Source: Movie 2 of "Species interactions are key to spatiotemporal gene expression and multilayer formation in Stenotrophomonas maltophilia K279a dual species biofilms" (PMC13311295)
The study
The authors grow biofilms of S. maltophilia, alone or with Pseudomonas aeruginosa or Staphylococcus aureus, film them live by lattice light sheet microscopy, and use fluorescent reporters to ask when and in which layers chosen genes are expressed.

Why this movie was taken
It is a single-species antibiotic experiment. The clinical isolate SKK55 carries a plasmid with the promoter of the β-lactamase gene bla2 driving sfGFP, so green reports bla2 promoter activity; there is no separate marker for all cells. Biofilms grow without flow at 37°C in 10% LB. By the printed labels, the left column has no ampicillin and the right has 100 µg/ml ampicillin (the supplied legend gives the opposite sides). It appears to be the experiment with ampicillin present from the start. Each column shows, top to bottom, a top view, a tilted 3D view and a side view. Printed clock 0 to 24 h; scale bar 40 µm (top view).

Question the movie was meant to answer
Does ampicillin affect bla2 reporter signal and biofilm development, and if so when and where in the biofilm?

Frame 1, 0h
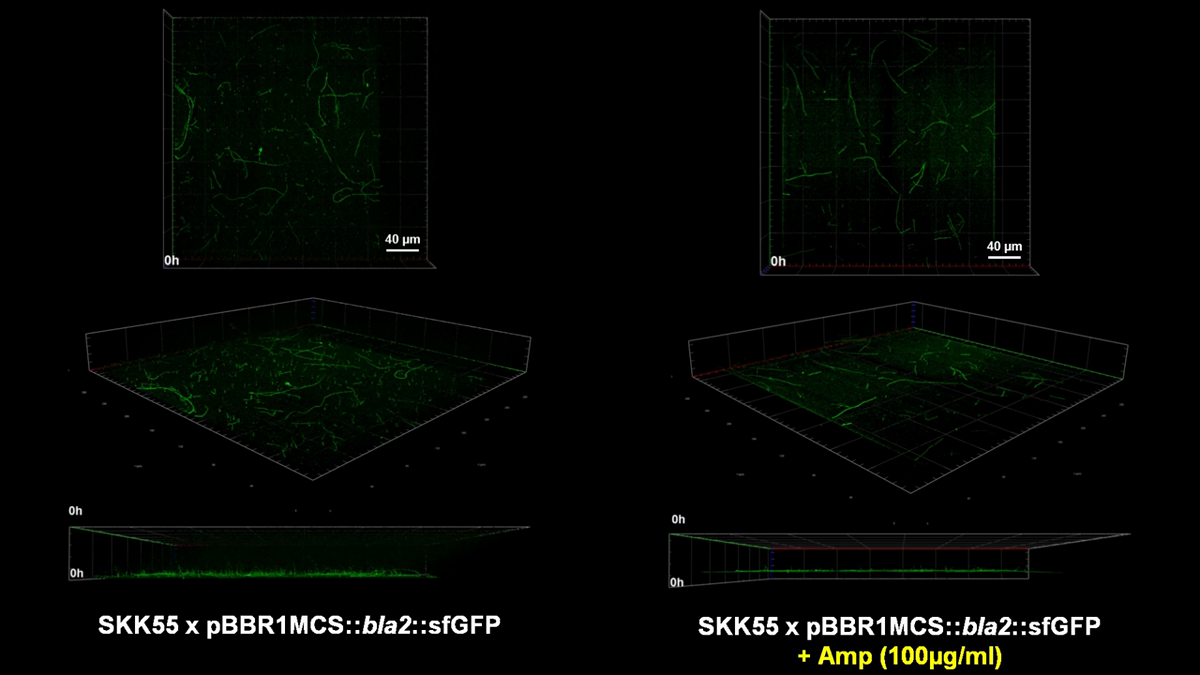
Stenotrophomonas maltophilia is a Gram-negative rod that attaches to surfaces and builds biofilm, and it carries inducible β-lactamases. In work on this species, bla2 encodes the serine enzyme L2, and AmpR is essential for its expression (PMC5574705). When a β-lactam blocks the penicillin-binding proteins that cross-link peptidoglycan, wall fragments accumulate in the cytoplasm and switch AmpR into an activator. L2 then hydrolyses the drug in the periplasm, and detoxification of the surroundings can shelter neighbours. The experiment asks whether ampicillin drives this response, in which layers, and at what cost to growth. Because sfGFP is stable, its signal will reflect accumulated promoter output, and cells with a silent promoter will be missed.

At 0 h both populations are sparse colonisers with weak but detectable bla2 reporter signal, including without ampicillin, which suggests basal promoter activity. Reporter-positive cells cover about 2% of the surface in each. Signal lies close to the substratum in side view, as a thin sheet with ampicillin and a slightly taller fringe without it, a difference that probably reflects seeding or field choice. Short rods lie among threads tens of micrometres long, some near 100 µm. These could be undivided filaments or end-to-end chains. Strain K279a forms long chains more often with ampicillin (PMC4667094), but threads occur here in both columns, so the drug alone cannot explain them.

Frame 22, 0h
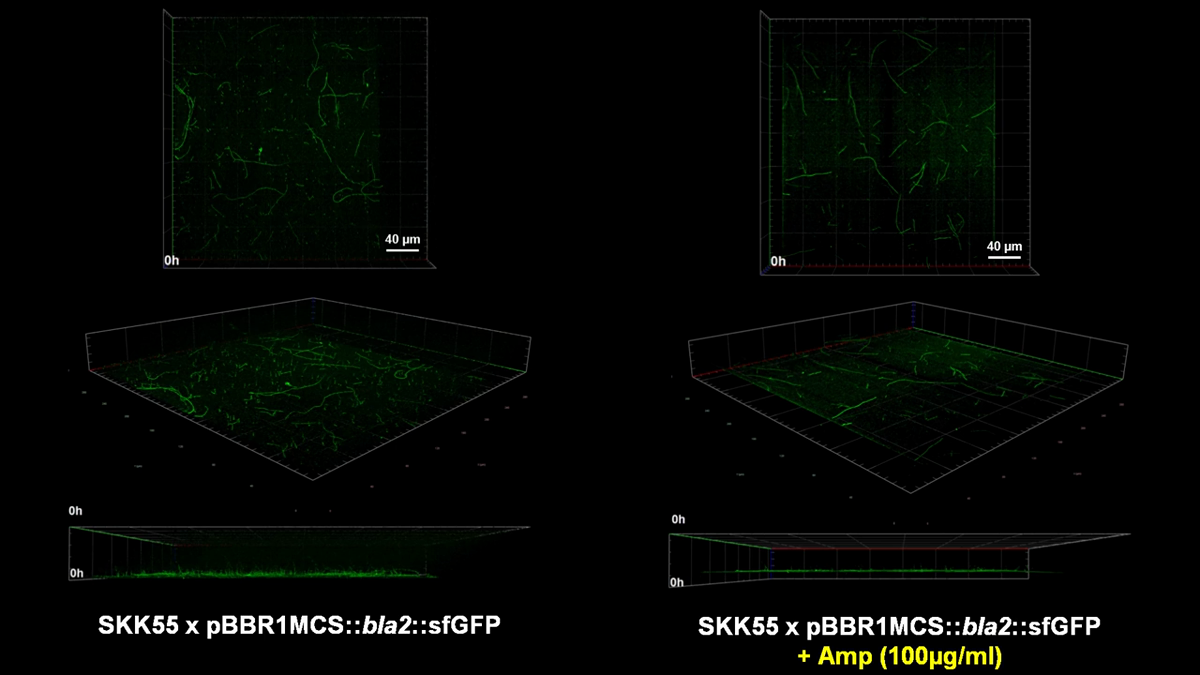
Neither population has changed: the clock still reads 0 h, and the same rods and threads lie in the same places with the same bla2 reporter signal, with and without ampicillin. This is the same time point held on screen, so the stillness cannot be read as firm attachment, stalled growth or a promoter that fails to respond.

It remains the baseline for both conditions: sparse cells near the substratum, with bla2 reporter signal already detectable in the absence of drug. Any induction by ampicillin would have to appear as a rise above that level. Because sfGFP must be transcribed, translated and matured before it fluoresces, reporter signal should lag promoter activation. With no marker for all cells, a later rise could also come from more cells rather than more expression per cell.

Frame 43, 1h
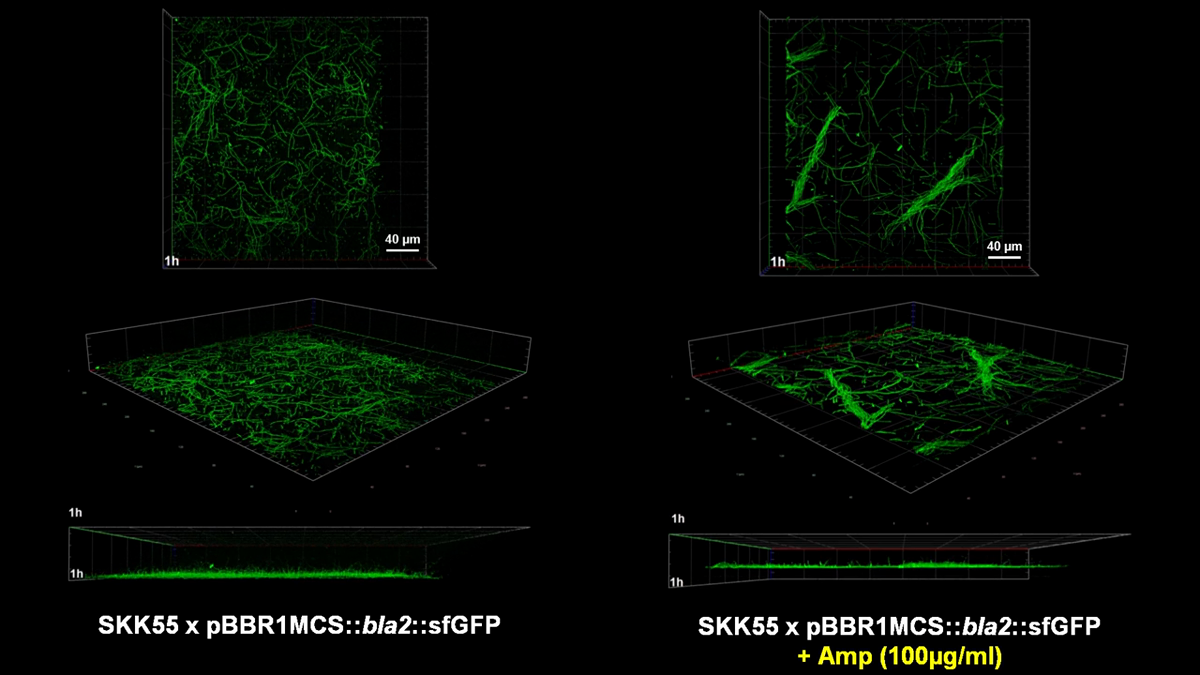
Both populations are gathering cells on the substratum faster than division alone is likely to explain. Without ampicillin, reporter-positive cells cover about 2% of the surface at 0 h, 10% at 0.5 h and 19% at 1 h, as scattered threads join into an open network, still concentrated in a low basal layer. Settling from the medium probably adds to elongation, although dim cells crossing the detection threshold could contribute. Many threads change position or are replaced in the first half hour, suggesting that early attachment is loose.

With ampicillin, the surface stays at about 2% cover until 0.5 h. By 1 h it reaches about 13%, with more threads and two bundles of roughly parallel threads, each about 140 µm long. Bundles this large were probably delivered as aggregates or assembled from drifting threads, rather than grown in place. Drug-altered surfaces or blocked cell separation might favour bundling, but one field cannot show this, and the untreated network also holds a looser group of parallel threads. Single threads brighten between 0.5 and 1 h but do not yet exceed untreated ones, so early bla2 induction is possible rather than shown; the bundles' intensity partly reflects overlapping cells.

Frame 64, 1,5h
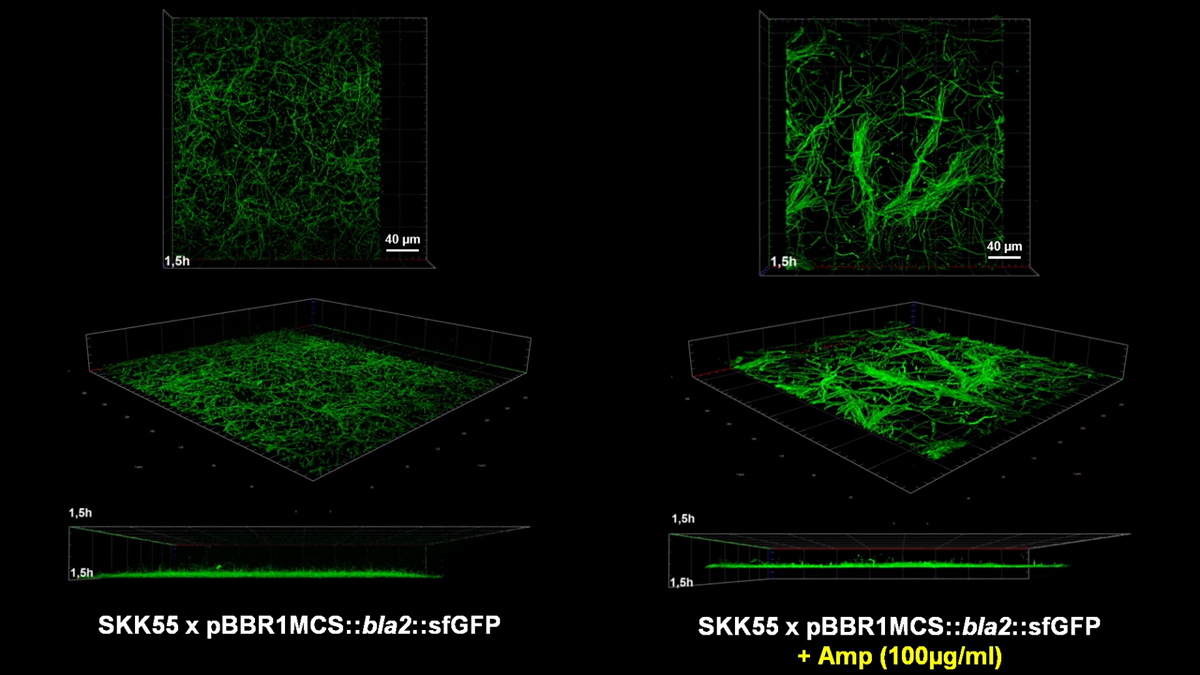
The ampicillin-treated population is still assembling bundles, and these are not fixed structures. Two more bundles, each about 150 µm long, now lie where only scattered threads lay half an hour ago, too fast for growth in place, so settling or sideways gathering of threads remains likely; one could be an older bundle displaced. Meanwhile, the earlier right-hand bundle broadens and frays, and the left-hand site holds a looser fan. This suggests that weak side-to-side contacts hold the threads together, allowing them to slide or spread once on the surface. More single threads also fill the gaps.

Without the drug, cells form a finer, more even mesh with no comparable bundles. Both communities cover about a third of the surface as thin basal layers, so ampicillin has not stopped surface colonisation.

The typical thread is now about as bright with ampicillin as without it, having started dimmer, while the brightest treated signal, mostly in bundles, clearly exceeds anything untreated. The treated cells are therefore gaining bla2 reporter signal faster, which fits early induction, but overlap in the bundles, thicker drug-altered cells or unequal display settings could contribute.

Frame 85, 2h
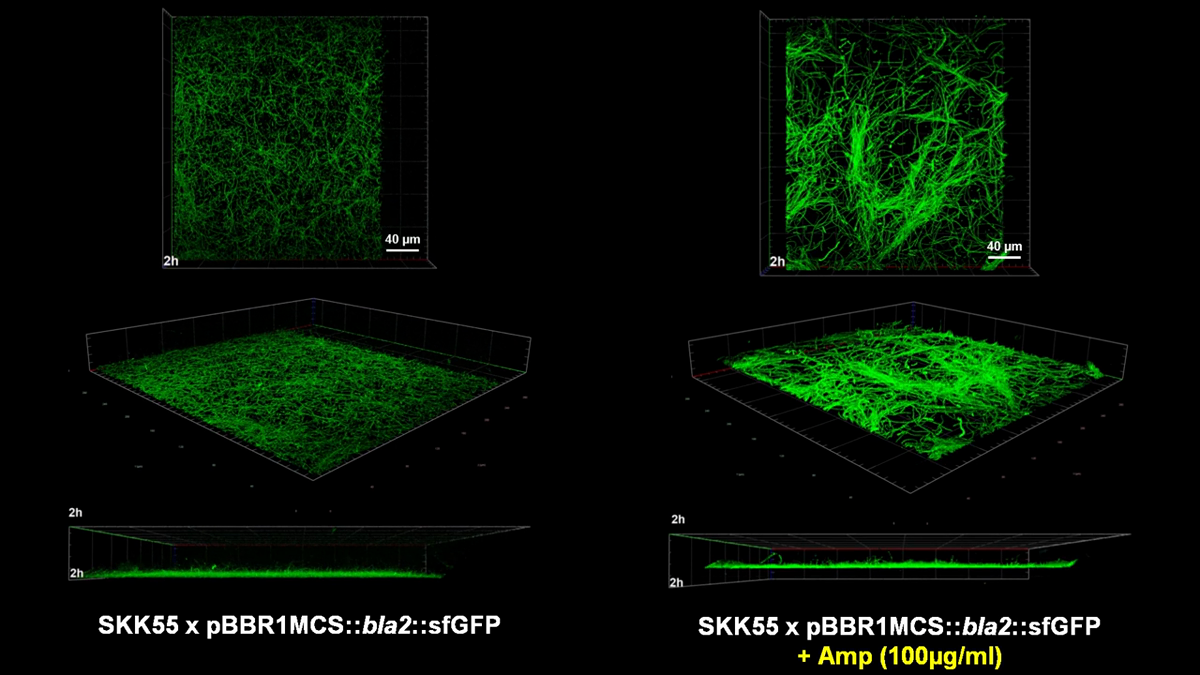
The ampicillin-treated population is now filling the spaces between its bundles, and the two communities are diverging in reporter output and cell form. Long, curved, sometimes looping threads occupy gaps that were nearly empty at 1.5 h. Threads that elongate while stuck at several points would buckle this way, so growth in place probably now adds to settling, though flexible threads could also land curved. The left-hand bundle keeps its place, suggesting firmer attachment, while the slender middle one frays and the right-hand one spreads into a broader, looser band.

Without the drug, the mesh becomes finer and more even, with fewer long threads traceable. It spreads from about 32% to 45% of the surface, and its threads brighten only slightly. Division or chain separation may be continuing there, while ampicillin, which can block septation, keeps threads long; crowding could also hide long threads.

The typical treated thread is now clearly brighter than the untreated one, having risen several-fold since 0.5 h, which supports continued induction over basal bla2 expression, though overlap adds to it. Both biofilms remain thin basal layers, so this response precedes any clear vertical growth.

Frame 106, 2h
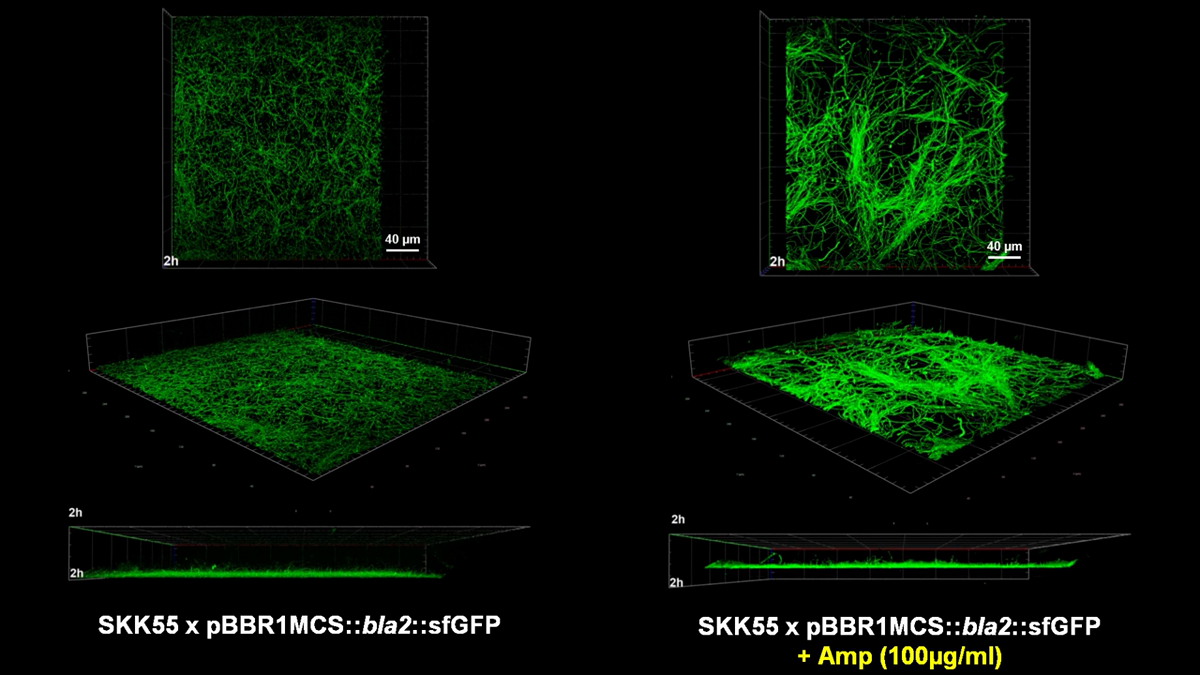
Neither population has changed. The clock still reads 2 h and every mesh strand, bundle and looping thread keeps its place, so this is the same time point held on screen. It cannot show that the bundles have become firmly attached or that bla2 induction has levelled off.

The held view does qualify the description of both communities as thin basal layers. In side view, each has a dense sheet on the substratum with a sparse fringe of fine threads reaching above it, with and without ampicillin. These are probably free ends of cells or chains anchored below, or cells just arriving from the medium. Either could contribute to later upward growth. The fringe gives weaker reporter signal than the sheet, but so few cells overlap there that this says little about whether bla2 promoter activity differs between layers.

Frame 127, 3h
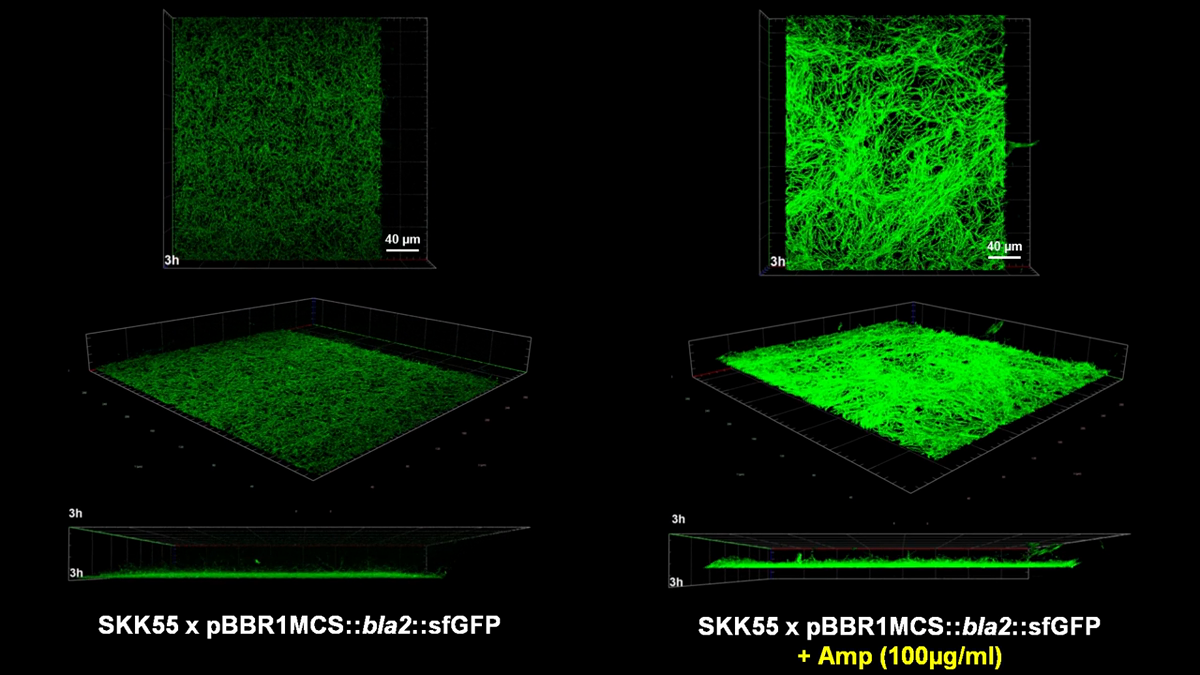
The ampicillin-treated population is closing into a nearly continuous mat while its bla2 reporter signal keeps climbing. Curved and looping threads steadily fill the gaps, taking cover from about 57% to 92% of the surface, and the older bundles stay recognisable but merge with their surroundings. This favours elongation of anchored threads, with division probably still impaired, though settling may add to it. Ampicillin is therefore reshaping these cells without stopping biomass gain. The mean signal more than doubles, and threads in the remaining gaps brighten too, which supports continued induction.

Without the drug, the mesh becomes finer and denser, with few long threads left. Its cover rises from about 45% to 68% while individual strands keep nearly the same signal, so growth or settling continues and basal bla2 output roughly keeps pace with dilution of sfGFP. The gap between the conditions is now about 2.6-fold.

With ampicillin, a clump of aligned threads now appears well above the mat. It shows that bundles can exist off the surface, supporting the earlier idea of delivery as aggregates, although it could instead have detached. Both attached communities remain low.

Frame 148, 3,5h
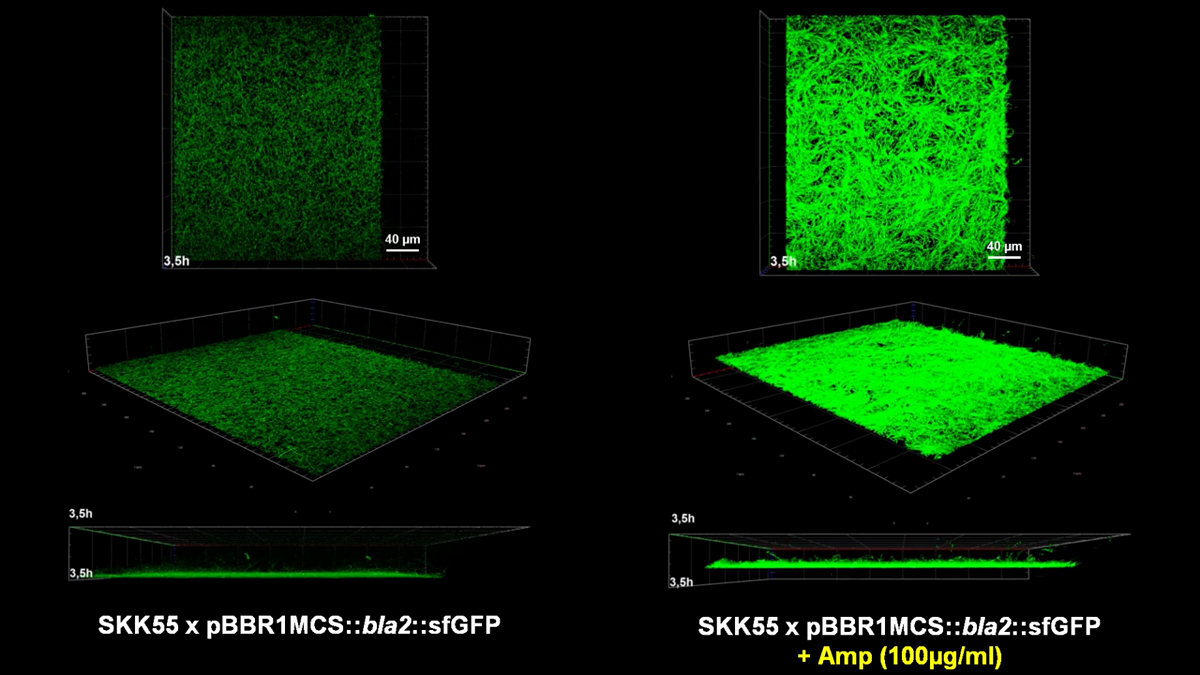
The ampicillin-treated population has shifted from long threads to a tighter mesh of shorter, kinked segments, and its bundles have largely dissolved into the mat. The sweeping and looping threads seen at 3 h are mostly untraceable, and short pieces pointing in many directions fill most gaps. Filaments or chains are probably dividing or breaking up, with the pieces pushed out of line as they grow. This weakens my earlier suggestion that division is still impaired. β-lactamase may have lowered the ampicillin enough for septation to resume, but drug level is not measured, and buckling or crowding could also hide long threads.

The mat's bla2 reporter signal rises by about 30%, partly because cells now cover nearly the whole surface. Stable sfGFP would stay bright even if induction were easing, and overlapping cells hide changes per cell.

The suspended clump is gone, having settled, dispersed or drifted away; only small fragments remain above the mat. Without the drug, the mesh keeps the same cover and signal, so its bla2 reporter output has levelled off about 3.4-fold below the treated mat. Both biofilms remain low.

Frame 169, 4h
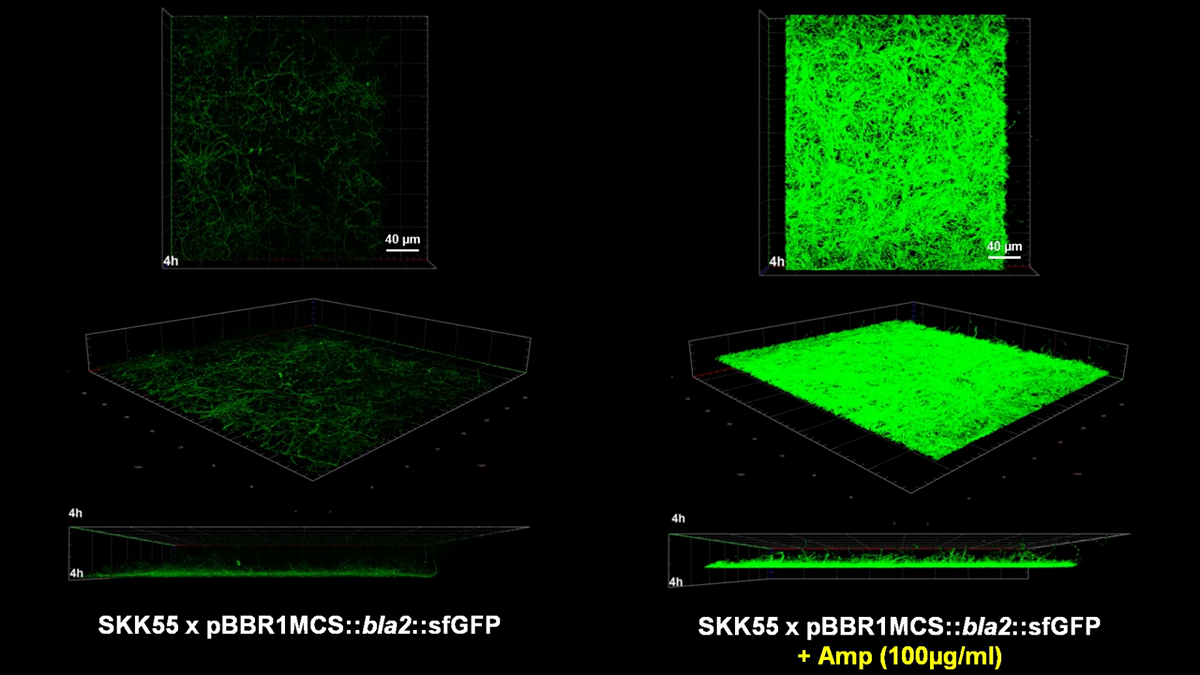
The untreated population abruptly loses about 70% of its bla2 reporter signal as its dense basal mesh drops from view, while the ampicillin-treated one starts to extend upward. Without the drug, a sparse web of long, curved threads replaces the even carpet of short segments within half an hour, and the haze above the basal layer brightens. Dilution of stable sfGFP is too slow to explain this alone, and the mesh had not been fading beforehand. The short cells may have detached or dispersed into the medium, leaving chains or filaments behind, but a shift of the imaged volume off the basal layer would look similar. In the same study's untreated K279a biofilm, a tdTomato tag also loses about 60% between 1.5 and 3 h, leaving filaments conspicuous in a layer that stays in place, so such a fall need not be specific to bla2. The threads probably were not all formed in this interval, and the mesh may have hidden them.

With ampicillin, cells fill most remaining gaps, and upright threads now rise across much of the mat, probably anchored cells or chains growing into open medium. Their strong bla2 reporter signal shows that it is not confined to the base, though the side view saturates there and prevents comparing layers.

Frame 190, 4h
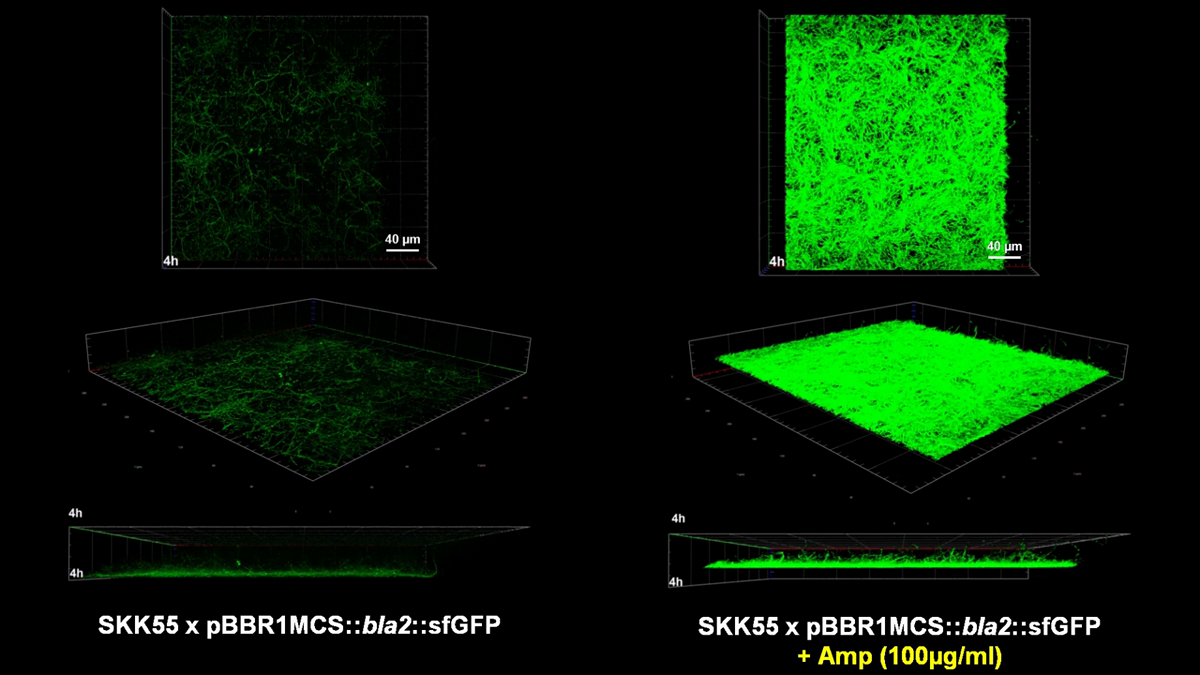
Neither population has changed. The clock still reads 4 h and every thread keeps its place, so this is the same time point held on screen, and it cannot show whether the loss of the untreated mesh has stopped or whether the upright treated threads are stable.

The held view does qualify that loss. Without the drug, a continuous though dim band of bla2 reporter signal still lines the substratum in side view, so the attached layer has not been cleared completely. Faint, diffuse signal and one compact bright cluster lie above it. The haze could be short cells released into the medium, which would fit partial dispersal, but blurred light from the layer below would look similar. Because cells with little sfGFP go unseen, the sparse web may also understate how many cells remain. The gap between the two conditions therefore measures reporter output more securely than biomass.

